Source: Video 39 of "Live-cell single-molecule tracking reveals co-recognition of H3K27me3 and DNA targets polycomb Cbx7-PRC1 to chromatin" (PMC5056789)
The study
The authors track single molecules of Polycomb Cbx proteins in living mouse embryonic stem cells, and use mutant proteins and knockout cells to ask how these proteins are targeted to chromatin.

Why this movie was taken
It belongs to the residence-time experiments on Cbx7 variants. Wild-type (PGK12.1) cells stably express, at basal level without doxycycline, HaloTag-Cbx7ΔCD-ATL, which lacks amino acids 1-83, covering the chromodomain (CD) and the neighbouring AT-hook-like (ATL) motif. HaloTag is labelled with the dye JF549, shown in green; the dye was applied sparsely so that individual fluorescent spots can be followed. There is no separate nuclear or DNA marker. Single panel, inclined (HILO) illumination at low laser power. Each frame is a 30 ms exposure followed by 170 ms dark, so 0.2 s per frame; the printed clock runs from 0.0 to 49.8 s. Scale bar 2 µm. A spot may vanish by leaving, moving out of focus or bleaching.

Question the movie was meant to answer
How long do individual molecules of this Cbx7 variant stay in one place, and how many are stationary rather than moving?

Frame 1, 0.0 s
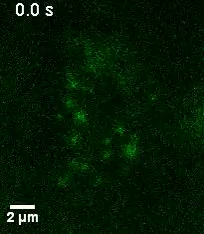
Cbx7 is a subunit of the Polycomb repressive complex PRC1, which helps keep developmental genes silent in embryonic stem cells. From other work, its chromodomain recognises H3K27me3, the histone mark laid down by PRC2, the neighbouring ATL motif contacts DNA, and a C-terminal box binds Ring1b, linking Cbx7 to the rest of PRC1. Bound Cbx7 normally exchanges with a freely diffusing pool. This variant has lost both the chromodomain and ATL but should keep the Ring1b-binding end, so the experiment asks how much stable chromatin binding survives without direct contacts to mark and DNA. These wild-type cells also still have their own Cbx7 and H3K27me3.

At the start, labelled molecules occupy a region roughly 8 by 12 µm, probably one nucleus, with signal from a likely neighbour at the edge. About ten foci stand out over a faint haze. Some are compact, as expected of molecules that barely moved during the 30 ms exposure; others are broad and could be moving, out of focus or several molecules together. The haze probably includes fast molecules smeared out by their own diffusion. A single frame cannot say which foci are chromatin-bound; that requires persistence at one place over successive frames.

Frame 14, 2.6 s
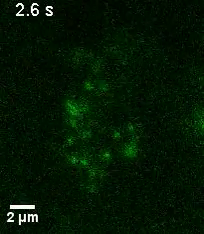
Most of this Cbx7 variant stays mobile or stops only briefly, while a small minority remains in place for seconds. Across most of the left and lower nucleus, the pattern of foci is redrawn within a few tenths of a second. One bright, compact molecule near the lower middle appears only at 2.2 s, absent at 2.0 s and replaced by a diffuse patch at 2.4 s, so its visible stop lasted under 0.4 s; bleaching or a move out of focus could also have ended it.

Three signals persist. The broad focus on the right side of the nucleus keeps its position, so motion no longer explains its width. It may be a cluster, possibly a Polycomb-rich site, or an out-of-focus molecule. The compact focus beside it shifts by about 0.4 µm while its neighbour stays put, so the nucleus did not simply drift; a molecule on locally mobile chromatin is one possibility. A compact focus on the middle left stays within about 0.2 µm in every frame until broader signal covers it at 2.6 s, as expected of a bound molecule. Ring1b could probably provide such tethering through PRC1, but the movie cannot show it.

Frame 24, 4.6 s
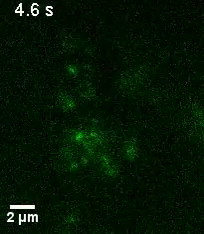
This Cbx7 variant keeps exchanging quickly, and one of its three long stops now ends. The compact molecule near the right side of the nucleus wanders by up to about 0.5 µm at 2.8 and 3.0 s and is gone at 3.2 s, so it stayed visible for at least 3 s; the disappearance could be unbinding, bleaching or a move out of focus. The middle-left molecule is back at its site by 2.8 s and remains within about 0.2 µm through 4.6 s, so one compact, molecule-sized focus is held without the chromodomain or ATL. The broad focus on the right also holds its position, though dimmer in this last frame. Ring1b within PRC1 remains a candidate anchor for both, but the breadth of the right-hand focus keeps a cluster or out-of-focus signal possible there.

A shorter stop shows at the lower left, where a compact molecule stays fixed from 2.4 to 3.2 s. Elsewhere, molecules are redistributed between frames. A bright focus on the left at 4.2 s is missing from that spot at 4.6 s, when another lies about 1 µm away; identity is lost across such a step. Foci remain about as numerous, so bleaching has not yet visibly drained the labelled pool.

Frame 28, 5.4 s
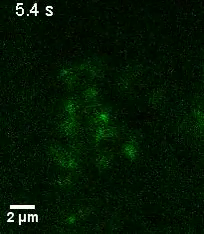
The two behaviours of this Cbx7 variant coexist: most molecules stop too briefly to be followed, while a few are held in place. In the middle of the nucleus, the bright compact molecule at 4.6 s is missing from its site by 4.8 s, and another compact focus more than 2 µm away at 4.8 s has gone by 5.0 s. Such visits span one exposure, so they could be weak, short-lived contacts or molecules caught during slow movement.

The middle-left molecule, in place since the start, keeps its site until 4.8 s; from 5.0 s the signal there sits about 0.3 µm lower. Nearly 5 s of tight confinement would fit one bound molecule that then loosened or was replaced. The broad focus on the right stays put and is bright again at 5.4 s, so its earlier dimming did not mark departure; it has now lasted over 5 s. A smaller focus at the lower end of the labelled region also stays within about 0.2 µm from 4.6 to 5.4 s, though whether it belongs to this nucleus is unclear. PRC1-mediated tethering could probably explain the fixed signals, but trapping unrelated to chromatin remains possible.

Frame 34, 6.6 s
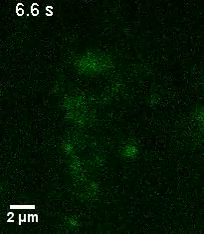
This Cbx7 variant shows stops of intermediate length, between its single-exposure visits and its multi-second stays. The bright compact molecule in the middle of the nucleus holds its site from 5.4 to 5.6 s; a dimmer focus lies about 0.7 µm away at 5.8 and 6.0 s, then vanishes. Near the lower middle, a focus recurs at nearly one site from 5.8 to 6.2 s, with a compact focus about 0.7 µm away at 6.4 s. Either case could be one molecule released and briefly recaptured, or two successive molecules. Weak contacts through Ring1b-containing PRC1 could probably produce such stops.

The middle-left site keeps a signal within about 0.3 µm until 6.2 s, then weakens to diffuse signal by 6.6 s, so that long occupancy ends by unbinding, bleaching or loss of focus. The broad focus on the right keeps its centre, though stretched at 5.8 s, and has lasted over 6 s. The lowest focus persists too, after shifting about 0.3 µm near 6.0 s. Compact foci are sparser by 6.6 s, but one dip cannot separate bleaching from fluctuation.

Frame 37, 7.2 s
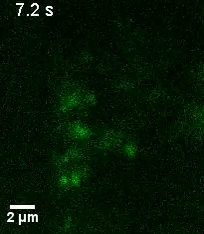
This Cbx7 variant still has mobile molecules feeding new short stops, so the sparse moment at 6.6 s was a fluctuation in visible molecules and not depletion by bleaching. The broad upper patch is gone by 6.8 s, while three sites on the left of the nucleus fill. A small focus appears there at 6.8 s and holds within about 0.3 µm through 7.2 s. A faint signal in the middle left at 7.0 s is brighter at the same place at 7.2 s. At the lower left, an elongated signal at 7.0 s gives way to two compact foci about 1 µm apart, which suggests two neighbouring molecules settling, though one moving molecule plus a newcomer is possible.

The lowest focus ends its roughly 2 s stay: at 6.8 s a focus lies about 1.5 µm away, at 7.0 s none is clear, and a weak signal returns near the old site at 7.2 s, perhaps another visitor. Only the broad focus on the right persists, now beyond 7 s, so lasting retention remains rare, whatever its cause.

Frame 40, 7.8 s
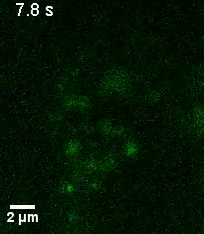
This Cbx7 variant lets go of most of its newly occupied sites within a second, so the apparent settling at 7.2 s was brief. The two compact foci at the lower left have dropped out by 7.4 s, which weakens my suggestion that two molecules had settled there. Broader signal returns near one of those sites at 7.6 s, followed by a compact focus about 0.8 µm away at 7.8 s. Successive visitors would fit, but so would one molecule moving locally, in and out of focus.

The middle-left molecule stays within about 0.4 µm from 7.0 to 7.6 s, then leaves its site empty at 7.8 s, when another focus lies about 1.3 µm away; the two cannot be linked confidently. This is another intermediate stop, perhaps a weak contact through PRC1.

The focus on the right keeps its centre within about 0.1 µm, now for nearly 8 s. Such tight confinement amid rapid turnover supports local retention, but does not show whether chromatin is the anchor.

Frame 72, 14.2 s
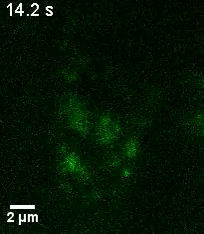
This Cbx7 variant keeps its two populations: a mobile majority, and one site retained far longer than the rest. The broad focus on the right stays within about 0.3 µm of its centre in nearly every frame, now for 14 s, although neighbouring signal makes it look extended at 8.8 and 10.0 s. Between about 8 and 11 s it dims by roughly a third without dropping out. A single dye would bleach in one step, so partial dimming fits a local cluster losing or exchanging some labelled members, though slow defocus would look similar. Ring1b-dependent anchoring is only a guess.

Few other foci last: the bright lower-left focus at 7.8 s is absent by 8.8 s, and the compact focus about 2 µm below the fixed one at 14.2 s is a newcomer. Streaks 2 µm or longer at 10.0 and 11.0 s probably combine several molecules, since that is far to diffuse in 30 ms. Signal is sparse around 11 s but strong again in the left and middle of the nucleus at 14.2 s, so bleaching has not exhausted the labelled pool.

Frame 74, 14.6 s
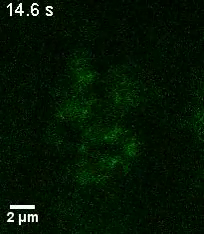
This Cbx7 variant slips back towards its mobile state: within 0.4 s most bright foci give way to dim, diffuse patches, while the fixed site on the right keeps its centre within about 0.2 µm. The bright lower-left focus drops at 14.4 s to a weak signal about 0.6 µm away, and by 14.6 s only a broad patch remains about 1 µm from there. A molecule leaving its stop would fit, as would bleaching or a move out of focus.

The compact newcomer below the fixed site dims and shifts about 0.4 µm by 14.4 s, leaving only a trace at 14.6 s, so its clear stop was brief. In the middle of the nucleus, signal recurs within about 1 µm in all three frames but changes shape each time. That suggests several molecules passing through, or loosely confined ones, rather than one firmly bound. Weak contacts through PRC1 could probably produce such local lingering, but simple crowding could too.

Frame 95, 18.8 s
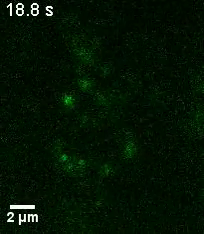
This Cbx7 variant still turns over at most sites, but the fixed site on the right of the nucleus now has a held neighbour. Its broad focus keeps its centre within about 0.2 µm in most frames, now for more than 18 s. A weaker focus about 1.4 µm above it is present in every frame from 14.8 to 18.0 s, within about 0.2 to 0.3 µm, then fades. One confined molecule held for 3 s would fit, as would a small cluster of attachment sites.

Near the lower middle, a bright compact molecule stays within about 0.1 µm from 15.0 to 15.6 s and is gone at 15.8 s. So abrupt an end suits unbinding or bleaching in one step.

On the middle left, signal returns within about 0.7 µm at each check from 15.2 s, switching between broad and compact before becoming a bright focus from 18.6 s. Repeated weak capture, perhaps through Ring1b in PRC1, is possible, as is one loosely confined molecule. At the lower left, one small focus has held its place since 18.4 s, and the other is newly visible at 18.8 s.

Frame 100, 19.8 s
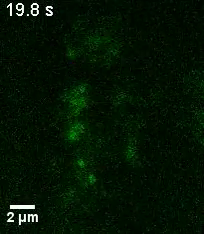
This Cbx7 variant now makes several intermediate stops at once while mobile molecules pass between them. The bright middle-left molecule stays within about 0.3 µm from 18.8 to 19.4 s and dims at 19.6 s; by 19.8 s a broad patch lies about 1 µm away. Unbinding into local diffusion would fit, as would bleaching or defocus followed by another arrival. A weaker neighbour, about 1.5 µm from it, recurs within about 0.5 µm until it merges with that patch.

Of the small lower-left foci, the newer goes by 19.0 s, while the one in place since 18.4 s recurs within roughly 0.2 µm in every frame, now for 1.4 s. One held molecule, perhaps through Ring1b in PRC1, is the simplest reading, though rapid replacement at a favoured site could also explain it.

The fixed site on the right keeps its place within about 0.3 µm, now for nearly 20 s, though dimmer at the end. Earlier dimming partly recovered, so this is not yet evidence of departure.

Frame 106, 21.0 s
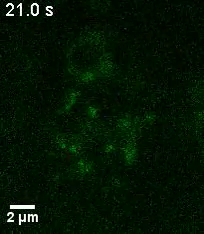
This Cbx7 variant now holds a molecule at one lower-left site for more than 2 s, while most other molecules keep moving or stop for one exposure. Of the two compact lower-left foci at 19.8 s, one is gone by 20.0 s; the other stays within about 0.2 µm through 21.0 s, apart from 20.8 s when broader signal overlaps it. It has been in place in every frame since 18.4 s. One held molecule fits best, perhaps linked through Ring1b in PRC1, but rapid replacement between exposures cannot be excluded.

The focus on the right recovers from its dimming and holds within about 0.5 µm, now for 21 s, so it had not departed.

On the middle left, the bright patches collapse by 20.0 s, flare at 20.2 s and are then repeatedly redrawn, as expected of mobile molecules. The upper ring at 21.0 s is probably mobile or defocused molecules; signal lay inside that area at 20.4 s, arguing against a lasting exclusion zone such as a nucleolus.

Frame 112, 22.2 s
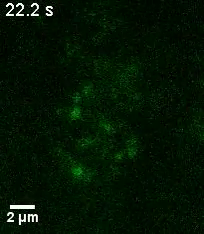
This Cbx7 variant keeps its lower-left site occupied until about 22 s, then loses it, while a new intermediate stop forms on the middle left. The lower-left focus is faint but in place at 21.2 s, lies within a curved bright patch at 21.4 s and recurs within about 0.2 µm through 22.0 s, by then broad. At 22.2 s a compact, bright focus sits about 0.7 µm away, and the old spot is dark by 22.4 s. The occupancy therefore lasted about 3.5 s; its last second is less certain, because neighbouring molecules overlap it. A separate focus about 1 µm above comes and goes between 21.0 and 21.8 s, as expected of brief visits.

On the middle left, signal stays within about 0.7 µm from 21.2 to 22.2 s, brightest at 21.6 s, as expected of loose tethering, perhaps through Ring1b, or of successive molecules.

The fixed focus on the right holds within about 0.4 µm, now beyond 22 s. The upper ring is gone by 21.2 s, which supports mobile or defocused molecules as its source.

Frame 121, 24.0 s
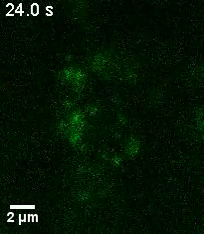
This Cbx7 variant makes another intermediate stop on the middle left, clearer than the last. The loosely confined signal there collapses at 22.4 s, and a compact focus at 22.8 s lies about 0.4 µm from the 22.2 s position. From 23.2 s a bright focus then stays within about 0.3 µm through 24.0 s, compact at 23.4 s and merging into a broader patch at the end. One molecule held for at least 0.8 s would fit, perhaps by Ring1b in PRC1. A second signal about 1.5 µm below it peaks at 23.4 s, fades at 23.6 s and returns within about 0.6 µm, more like repeated visits.

The bright lower-left focus at 22.2 s has lost its compact form by 22.4 s, leaving only weak, intermittent signal. Broad patches gather at the upper left from 23.4 s but change shape each time, as expected of mobile or defocused molecules.

The fixed site on the right keeps its place within about 0.6 µm, stretched at 23.2 s, and now exceeds 24 s.

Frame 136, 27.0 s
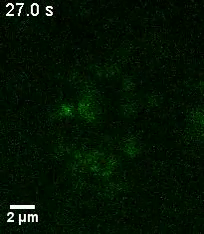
This Cbx7 variant extends its middle-left stop into one of the longer stays seen here, before the molecules around it rearrange. The bright focus holds within about 0.2 µm in nearly every frame from 24.0 to 26.0 s, with broader signal around it near 25.6 s. Counting from 23.2 s, it has been held for nearly 3 s. It then shifts about 0.4 µm at 26.2 s and 0.7 µm at 26.4 s, and the old spot is empty by 26.6 s. Release of one tethered molecule, perhaps from a Ring1b contact in PRC1, would fit; so would its bleaching and the arrival of a neighbour. At 27.0 s a compact focus lies about 0.7 µm to one side and a diffuse patch to the other.

Other sites turn over: lower-left signal peaks at 24.4 and 26.0 s but changes place and shape, and the upper-left patches have faded by 27.0 s.

The fixed site on the right stays within about 0.5 µm, now for 27 s. Its tail at 26.4 s is probably neighbouring molecules, since it is gone by 27.0 s. The focus is dim again, as in earlier dips that recovered.

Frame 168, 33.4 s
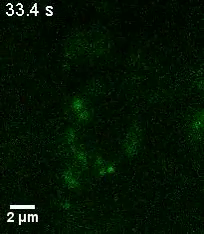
This Cbx7 variant continues its rapid turnover across the left and middle of the nucleus, but one molecule at the left edge is held for nearly 5 s. A dim, compact focus there stays within about 0.2 µm from 27.6 to 32.4 s in almost every frame, hidden only when a broad bright patch covers it at 31.2 s and blurred just after. One bound molecule would fit, perhaps through Ring1b in PRC1; unseen replacement would need each newcomer to land on the same spot within 0.2 s.

The middle-left area where a molecule was held earlier loses its focus by 28.0 s, fills with that 31.2 s patch, and regains a focus within about 0.5 µm of the old spot at 33.4 s, which favours repeated visits. The patch and the 5 µm band at 29.2 s are probably several mobile or defocused molecules.

At 32.4 and 33.4 s, molecules surround an empty centre, possibly a nucleolus, but signal crossed that area at 28.0 s, so lasting exclusion is not shown.

The fixed site recurs within about 0.6 µm, now for 33 s, but is dim and diffuse. Fresh compact foci, such as one at the lower middle, show the labelled pool is not exhausted.

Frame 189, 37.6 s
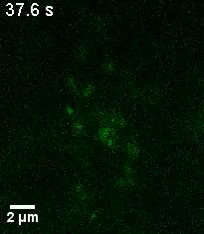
This Cbx7 variant moves into the area that looked empty at 33.4 s, so a stable exclusion zone such as a nucleolus now looks unlikely. Small foci enter it by 34.0 s, and a broad patch roughly 1 µm wide sits there at 37.6 s, probably several mobile or defocused molecules. The compact lower-middle focus is gone by 34.0 s.

On the middle left, a bright compact molecule appears at 34.4 s and stays within about 0.3 µm in every frame to 35.8 s. At 36.0 to 36.4 s a focus lies 0.7 to 1 µm away, and none is clear there by 36.6 s. A molecule held for 1.4 s and then released, perhaps from a weak Ring1b contact, would fit, though the later focus could be a newcomer. In the upper nucleus, a dim focus recurs within about 0.5 µm through most of this stretch.

The fixed site on the right stays within about 0.6 µm, now beyond 37 s. It brightens briefly at 34.8 s, with the peak displaced towards its upper neighbour, so another molecule may have passed rather than the first brightening. Foci are still numerous but mostly dimmer at 37.6 s, which could mean bleaching or more molecules out of focus.

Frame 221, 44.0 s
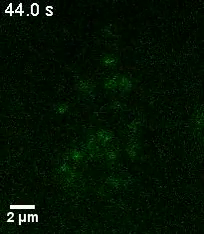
This Cbx7 variant now gives one of its clearest long stays: a compact molecule on the middle left is held for about 4 s. It is in place in every frame from 37.6 to 41.6 s, within about 0.2 µm, while other molecules pass beside it at 39.0 and 39.8 s and a second focus lies close by at 40.8 s. By 41.8 s it has vanished completely, as expected of a single molecule that unbound or bleached in one step. Ring1b in PRC1 could probably hold it, but nothing here identifies the anchor.

In the upper nucleus, a dimmer signal recurs within about 0.7 µm, settling at one place from 40.8 s and staying within about 0.4 µm to 44.0 s. One molecule held for 3 s would fit, but it is broader, so several molecules or defocus are possible.

Bright compact foci at 39.8 s show that the dimness at 37.6 s was not exhaustion of the labelled pool. Most other molecules still turn over. The fixed site on the right recurs within about 0.6 µm through 44 s, but is dim and stretched at the end, so continued residence of one molecule is uncertain.

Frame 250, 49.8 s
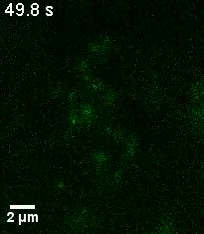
This Cbx7 variant ends the movie much as it began, with brief stops, rapid redistribution, an occasional stay of seconds and one persistent site. The upper-nucleus signal is gone from its place by 45.0 s, when the nearest compact focus lies about 1.5 µm below. To its left, a compact focus stays within about 0.3 µm in almost every frame from 46.0 to 48.0 s, drifts by about 0.4 to 0.5 µm by 48.4 s and is then lost. One molecule held for 2 s, perhaps through Ring1b in PRC1, would fit. A lower-left focus is matched at 47.8 and 48.8 s, then missing.

The fixed site on the right recurs within about 0.4 µm at every check to 49.8 s, so its stretching at 44.0 s was not departure. It stays broad, and its brightness has sunk gradually to about a quarter of the starting value, which suits several labelled molecules bleaching or exchanging better than one molecule held throughout. Losing the chromodomain and ATL therefore does not abolish local retention, but stays of seconds are uncommon here. Residence times would need tracking corrected for bleaching, and the effect of the deletion a comparison with intact Cbx7.

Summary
Cbx7 normally joins PRC1 to chromatin: from other work, its chromodomain reads H3K27me3, ATL contacts DNA and its C-terminal box binds Ring1b. The variant here lacks the first two, and most labelled molecules behave as a mobile pool making brief contacts, with most foci redrawn within 0.2 to 0.4 s. A minority of compact foci are clearly held, in nearly every frame and within about 0.2 to 0.4 µm: on the middle left from 0.0 to 4.8 s, 23.2 to 26.0 s and 37.6 to 41.6 s, beside the fixed site from 0.2 to 3.0 s, at the lower left from 18.4 to about 22 s, and at the left edge from 27.6 to 32.4 s. One broad focus on the right stays within about 0.6 µm from 0.0 to 49.8 s, fading gradually to about a quarter of its brightness. Signal in the nucleus above background falls by roughly 40%, so bleaching is substantial but does not exhaust the labelled pool. Ring1b could probably provide the residual tethering, but nothing here identifies the anchor.

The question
The movie answers this partly. Most visible stops last one exposure to under a second, about ten compact foci last roughly 2 to 5 s, and one site is occupied throughout. Stays of 2 s or more outside that site do not arise by chance overlap: none appeared when the frames were put in random order. Only about one sixth of the compact foci detected outside the fixed site belong to stays of a second or longer. The same measure gives about 60 to 70% for intact Cbx7 in the study's matching movie, so this variant is held far less often. That is one cell each, with different brightness and density, and fast molecules blur into haze, so these are not bound fractions. Visible times are shortened by bleaching and defocus, and the fixed site need not be one molecule, so 49.8 s is not a residence time. In other work, intact Cbx7 in embryonic stem cells has a long-lived residence time near 10 s [PMC5970213], and about 18% of it is chromatin bound [PMC7873255].

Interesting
1. The fixed site is about twice as wide as the compact foci and, at the start, carries roughly four times their total signal. Its slow fading, without one step to nothing, favours several labelled molecules, perhaps at a Polycomb-rich site. Confidence is high that it persists, moderate that it holds several molecules and low on the anchor, since an out-of-focus object or focus drift could mimic it; a fainter broad signal at the upper right edge also recurs throughout. Intensity-step analysis, co-imaging with Ring1b or H3K27me3, and a variant unable to bind Ring1b would test this.

2. Several long stays fall on the middle left, at spots up to about 1.4 µm apart (0.0, 18.6, 23.2 and 37.6 s), possibly a favoured area. Each stay is well supported, but confidence in a shared site is low, because the mobile pool is also densest there. Compare localisation maps with simulated diffusion and with free HaloTag.

3. The held molecule at 37.6 to 41.6 s vanishes between two frames. Bleaching and unbinding look alike here; imaging at different dark intervals would separate them.

4. Empty areas ringed by signal (21.0, 32.4 to 33.4 s) later fill or had been crossed before. They are probably chance gaps, not nucleoli; confidence is moderate. A nucleolar marker would settle it.

